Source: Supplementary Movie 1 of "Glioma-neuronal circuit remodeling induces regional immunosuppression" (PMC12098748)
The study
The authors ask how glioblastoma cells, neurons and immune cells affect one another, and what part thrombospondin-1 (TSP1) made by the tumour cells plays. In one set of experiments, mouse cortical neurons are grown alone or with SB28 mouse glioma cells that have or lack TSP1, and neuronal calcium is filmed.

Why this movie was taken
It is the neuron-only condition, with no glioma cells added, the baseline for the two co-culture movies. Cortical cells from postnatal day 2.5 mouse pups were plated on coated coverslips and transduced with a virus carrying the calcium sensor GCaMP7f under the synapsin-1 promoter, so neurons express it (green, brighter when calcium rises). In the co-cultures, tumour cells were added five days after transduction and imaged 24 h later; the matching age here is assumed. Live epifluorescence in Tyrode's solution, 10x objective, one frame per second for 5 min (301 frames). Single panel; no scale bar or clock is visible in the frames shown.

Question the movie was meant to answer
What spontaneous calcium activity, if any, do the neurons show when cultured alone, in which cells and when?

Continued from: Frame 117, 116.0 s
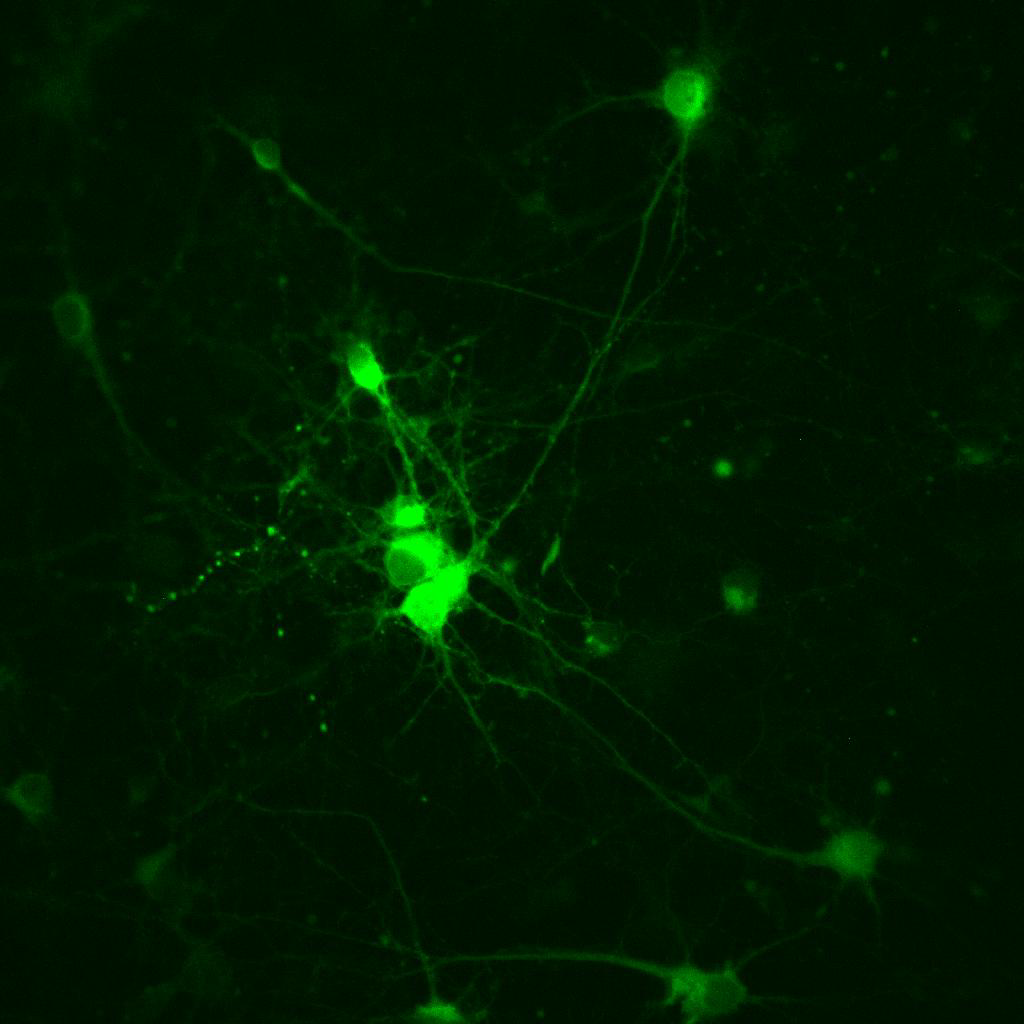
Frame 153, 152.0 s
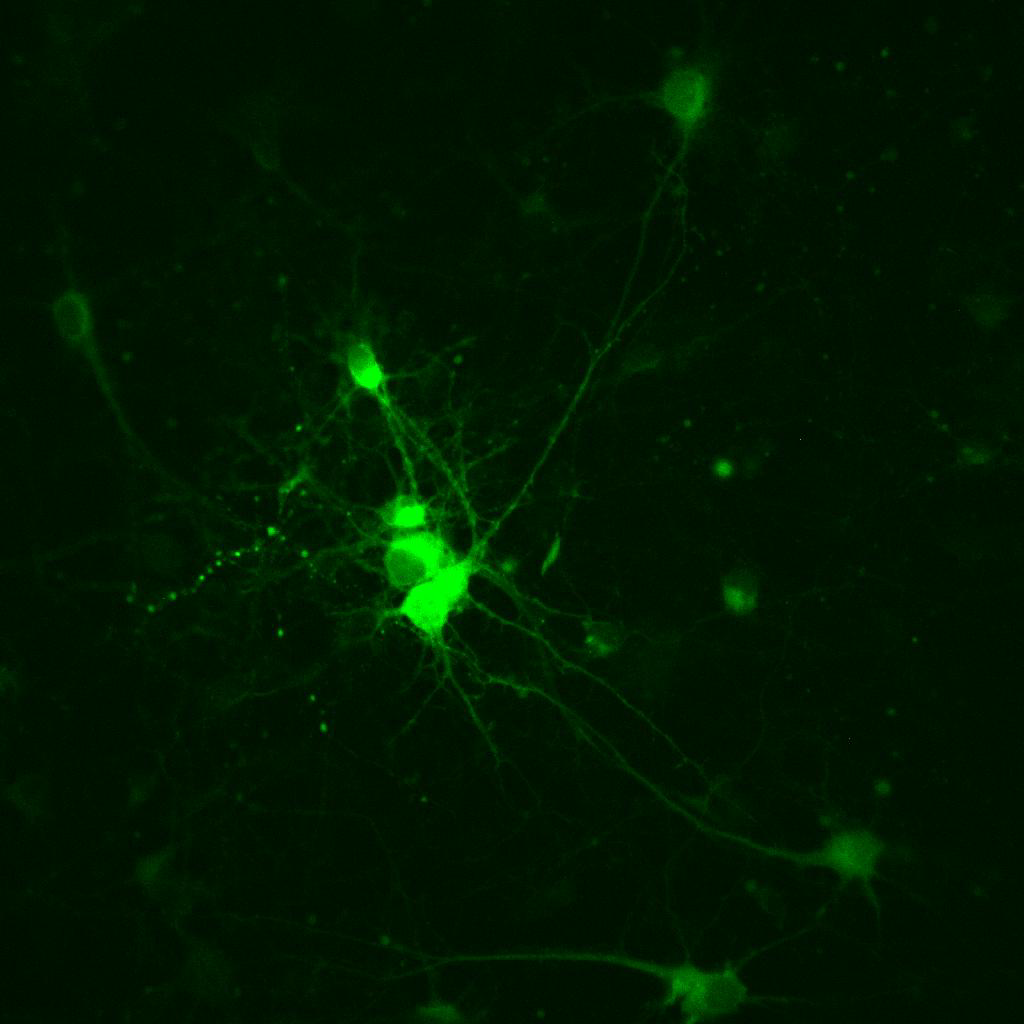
While the shared group recovers from its third burst, the right-edge neuron has a large, prolonged calcium rise of its own. It was still settling from that burst at 120 s, then jumps within one frame at 121 s, climbs for about 3 s to more than four times its resting signal and stays there until 128 s. Its soma, branched dendrites and fine terminal tuft all fill, and it has fallen to half by about 134 s, with a low tail that lasts beyond 146 s. No neighbour makes a matching rise.

This is the cell that fired alone at 62 s and joined the group at 114 s. Its one-second onset, beaded branches and participation in the burst argue for a neuron. Some 7 s at a plateau probably reflects sustained or repeated spiking, with calcium release from internal stores possibly adding to it. That the group did not follow shows that even strong activity in one cell need not recruit the network.

The upper-left, lower-left-edge and bottom-edge neurons return to baseline, the neuron above the cluster again dims slowly over its nucleus, and the star-shaped corner cell ends its plateau by about 125 s. No fourth shared burst appears up to 152 s.

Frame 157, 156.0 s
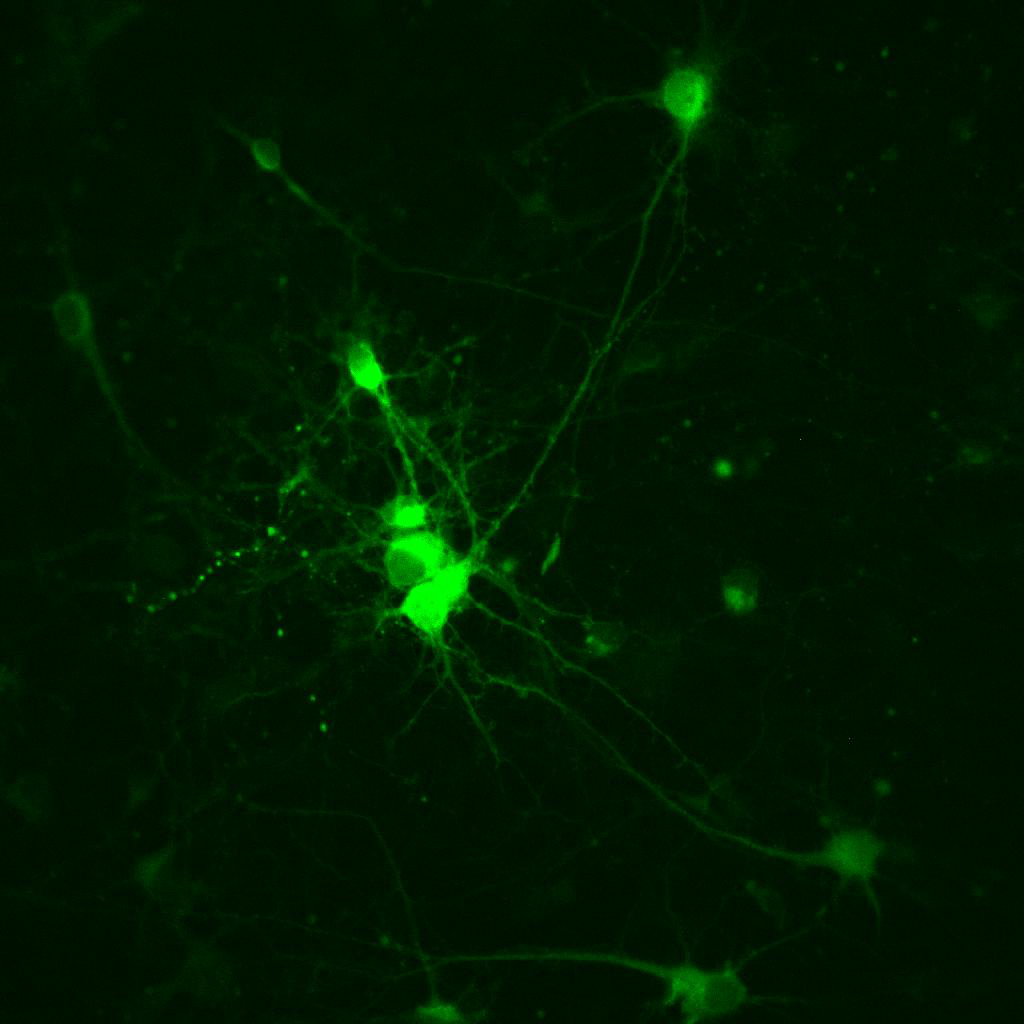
The neurons fire a fourth shared burst between 152 and 153 s, about 39 s after the third, so the gaps are now roughly 58, 37 and 39 s. Calcium jumps in the far upper, upper-left and bottom-edge neurons and in the fine neurites around the cluster, while the lower-right neuron barely changes. Membership is not fixed: the lower-left-edge neuron, strong in the last two bursts, rises only about a tenth as much, and the right-edge neuron stays out. One round cell body right of the cluster is late, with a brief rise of roughly a fifth at 155 s, so at least some of these rounded cells can raise calcium. No lead-in is evident at 152 s, and the right-edge neuron had settled well before, so its solo rise is unlikely to have been the direct trigger.

The upper-left neuron's long process lights along its visible length within one frame, fitting spikes spreading rapidly rather than a slow calcium wave. By 156 s that process has faded markedly, yet its soma stays raised; the far upper neuron's fine dendrites also fade before its soma. Thin processes have more membrane per volume, so pumps probably clear them faster.

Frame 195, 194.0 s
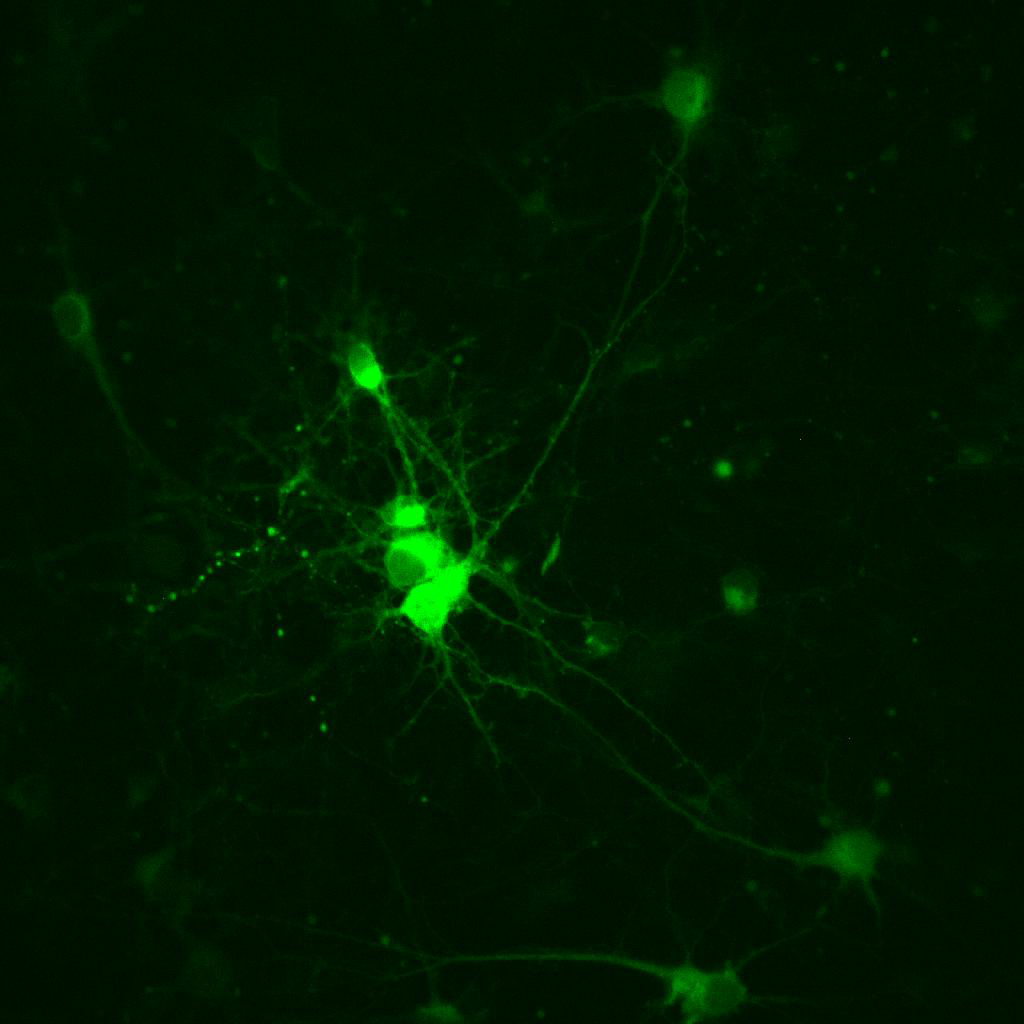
The neurons clear the calcium from the fourth shared burst and stay quiet as a group, with no fifth burst up to 194 s. The upper-left neuron's long process is almost gone by 162 s and its soma, which halves in about 3 s as after earlier bursts, is near rest by about 164–169 s. The bottom-edge neuron and the far upper neuron's soma also dim, while the lower-right neuron and most round cell bodies change little, so recovery still looks like calcium clearance rather than bleaching.

The neuron just above the cluster again loses signal over its nucleus over more than 10 s. Its repeated lag fits calcium leaving the soma and nucleus later than thin dendrites, though overlying cytoplasm may contribute.

The star-shaped corner cell has another slow plateau, from about 177 to 188 s, entirely inside the neuronal silence. Its rhythm is therefore separate from that of the bursting group.

About 41 s have passed since the burst began, already longer than the last two gaps. Synaptic recovery may permit another burst without fixing its timing.

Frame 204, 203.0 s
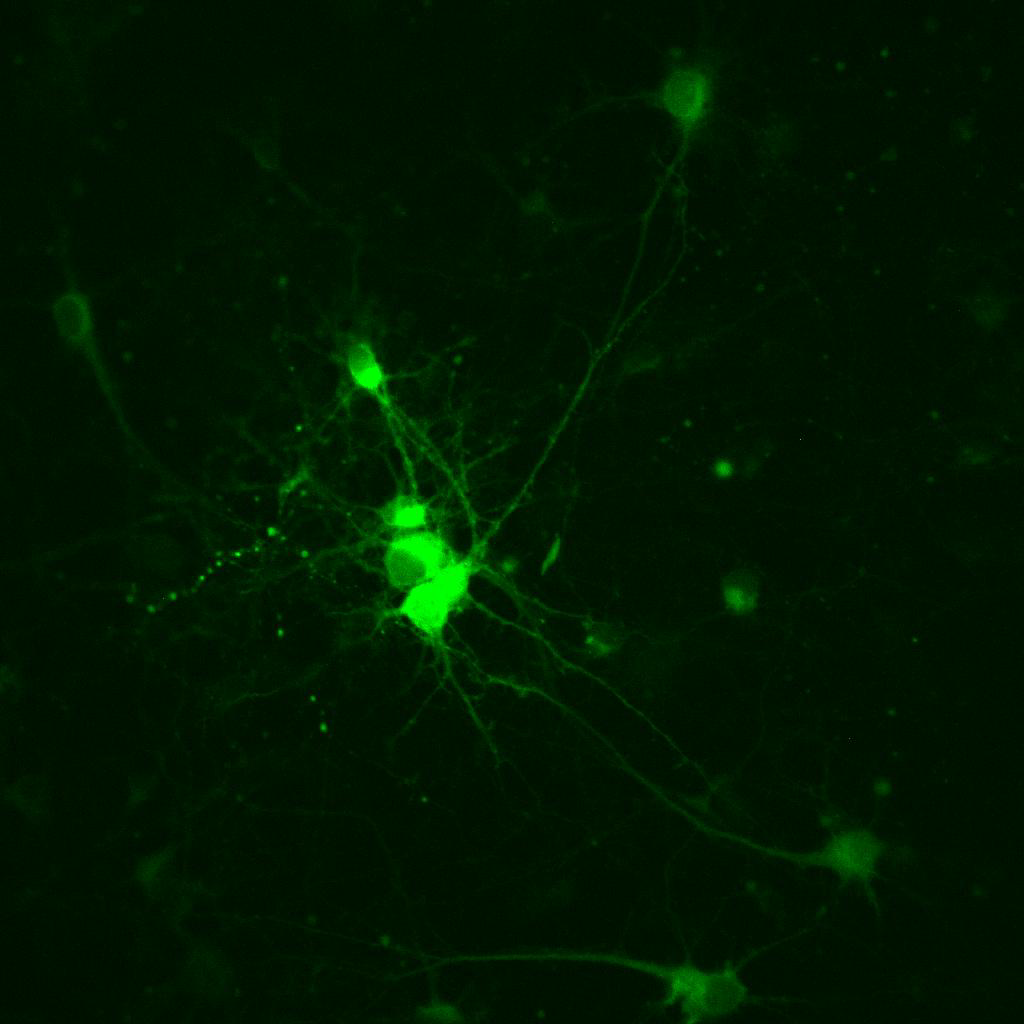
The neurons stay quiet as a group from 194 to 203 s, with no shared calcium jump and no clear solo event among the bursting cells. The far upper neuron's soma and side branches hold level, so no build-up of calcium precedes whatever comes next, at least in this cell.

About 50 s have now passed since the fourth burst began, longer than the last two gaps but still within the first, 58 s one. The neuron above the cluster holds steady over its nucleus, so its slow calcium recovery appears complete. That suggests residual calcium in this cell is not what delays the next burst. The network may be waiting for enough chance spiking to coincide, although lingering synaptic depression, which GCaMP7f does not report, remains possible.

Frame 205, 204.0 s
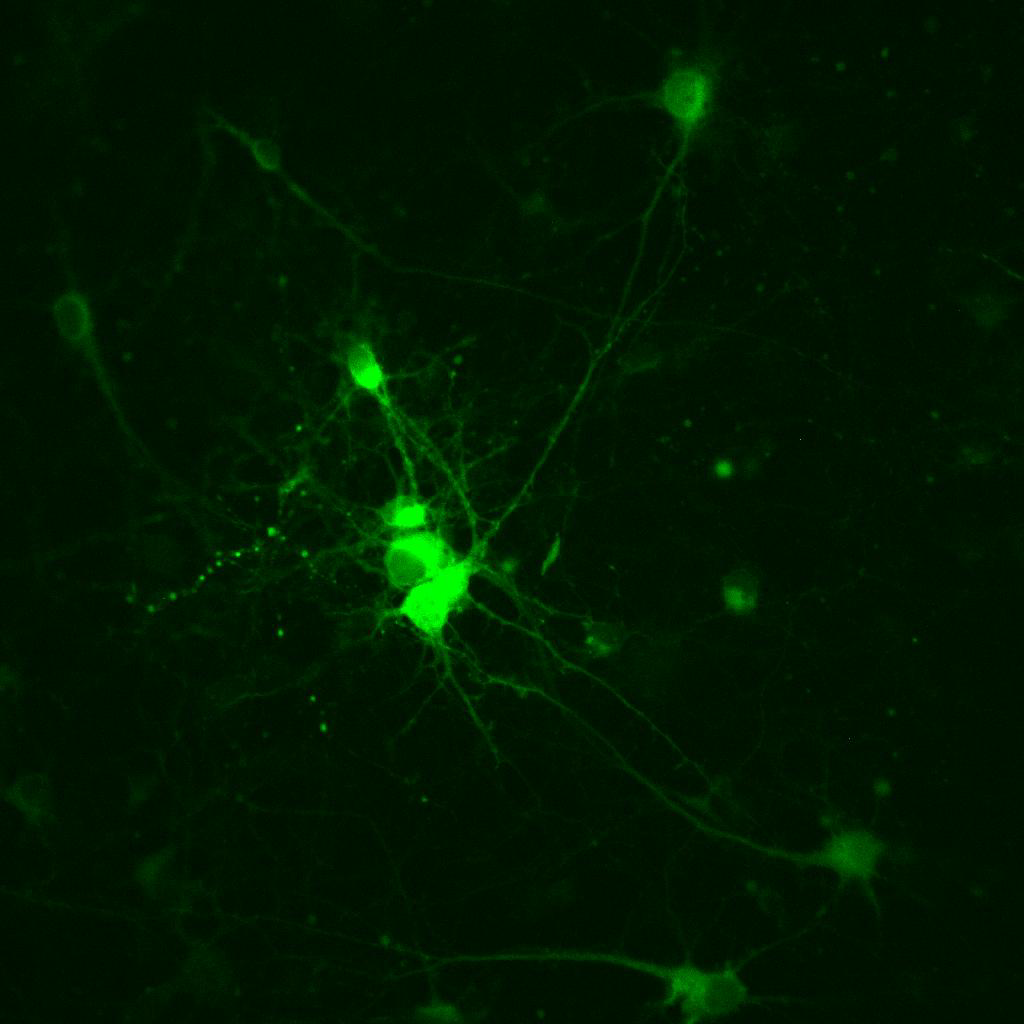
A smaller set of neurons fires a partial burst between 203 and 204 s, about 51 s after the fourth burst. Calcium rises visibly over only about a twentieth of the field, compared with nearly half in the earlier four. The upper-left neuron responds most, though with only about a third of its usual rise; the lower-left-edge neuron, whose unlabelled nucleus now stands out, and the far upper neuron rise modestly. Thin neurites at lower left and a process at the right edge also appear. The bottom-edge neuron, a strong member before, stays near rest, and the lower-right neuron and round cell bodies barely change. With no shared rise at 203 s, chance spiking is a good explanation for the start, though the trigger is unseen. Recruitment evidently stopped early, through too little excitation or incomplete synaptic recovery.

The upper-left neuron's long, thin process, probably its axon, lights up as far as the far upper neuron's dendrites and crosses them. That gives a possible contact site, but crossing is not proof of a synapse.

The neuron above the cluster shows almost no rise over its nucleus or dendrites, so it was hardly recruited.

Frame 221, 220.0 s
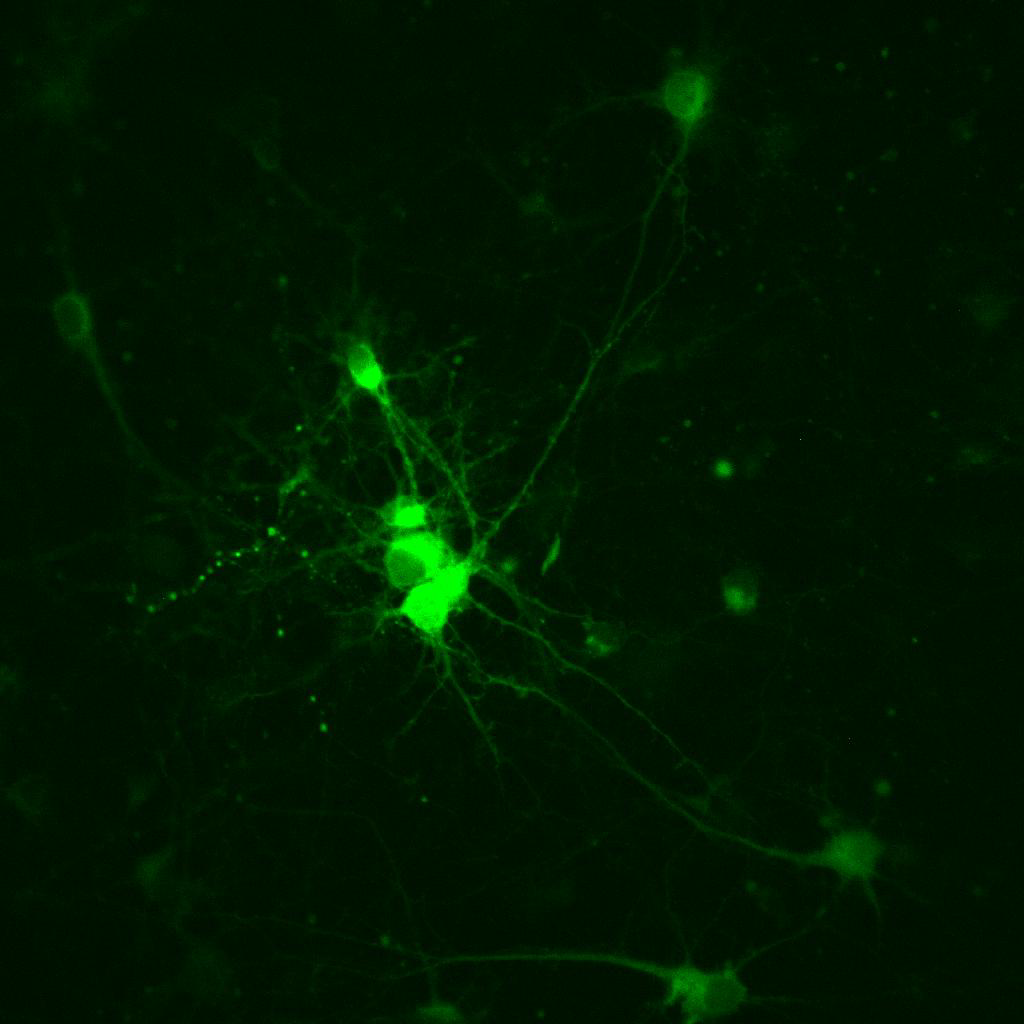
The neurons return to rest after the weak fifth burst and fire no sixth up to 220 s. The upper-left neuron's long process is nearly gone by 207 s and its soma is dim by about 209 s. The soma does not clear faster, however: it halves in about 3 s, as after the larger bursts, and looks recovered sooner because it rose only about a third as far. The pumps and sensor therefore work at their usual pace on a smaller calcium load, which fits fewer spikes per cell. The lower-left-edge neuron also fades, while the lower-right neuron and round cell bodies hold steady. The nucleus of the neuron above the cluster never fills.

The out-of-focus star-shaped cell near the upper-left corner begins its fifth slow plateau at about 213 s and is still bright at 220 s, while the nearby upper-left neuron stays at rest. These plateaus have come both with and without a neuronal burst nearby in time, so this one gives no firm warning of another burst.

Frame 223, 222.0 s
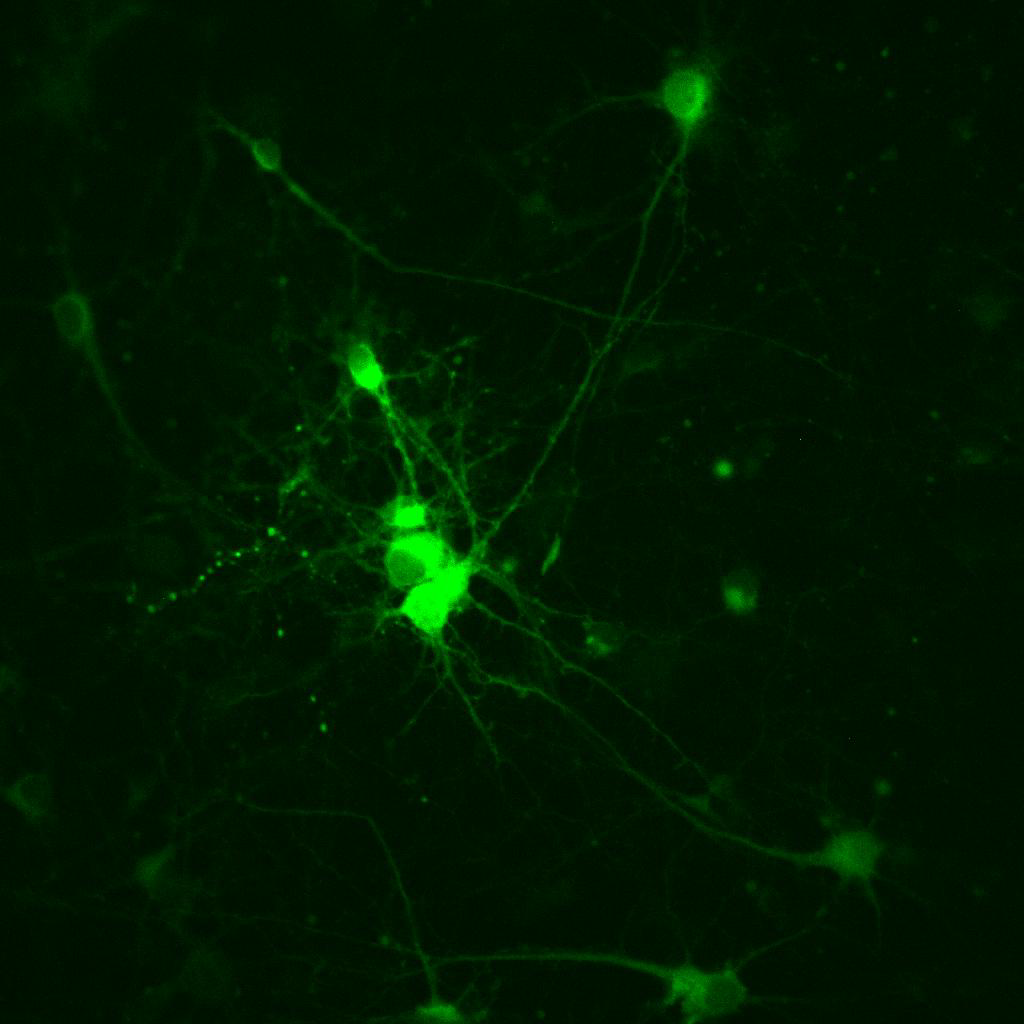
The neurons fire a sixth shared burst between 220 and 221 s, only about 17 s after the fifth and by far the shortest gap so far (the others were 37 to 58 s). It is of intermediate size: calcium rises over about a quarter of the field, against nearly half in the first four bursts. In cortical slice cultures small bursts tend to be followed by shorter silences, though on a much shorter timescale and with most earlier studies finding no such link (PMC4837393). The weak fifth burst may likewise have left less synaptic depression and slow potassium current behind, but one pair cannot establish this.

Calcium jumps in the usual members: the upper-left neuron and its long process, the far upper, lower-left-edge and bottom-edge neurons, and the dendrites of the neuron above the cluster, while the lower-right neuron and round cell bodies barely change and the right-edge neuron stays out. By 222 s fine dendrites are fading, but the somata remain raised.

The star-shaped corner cell was in mid-plateau, as in the third burst. Since it has also been quiet during other bursts, the overlap is probably chance and does not mark it as a starter.

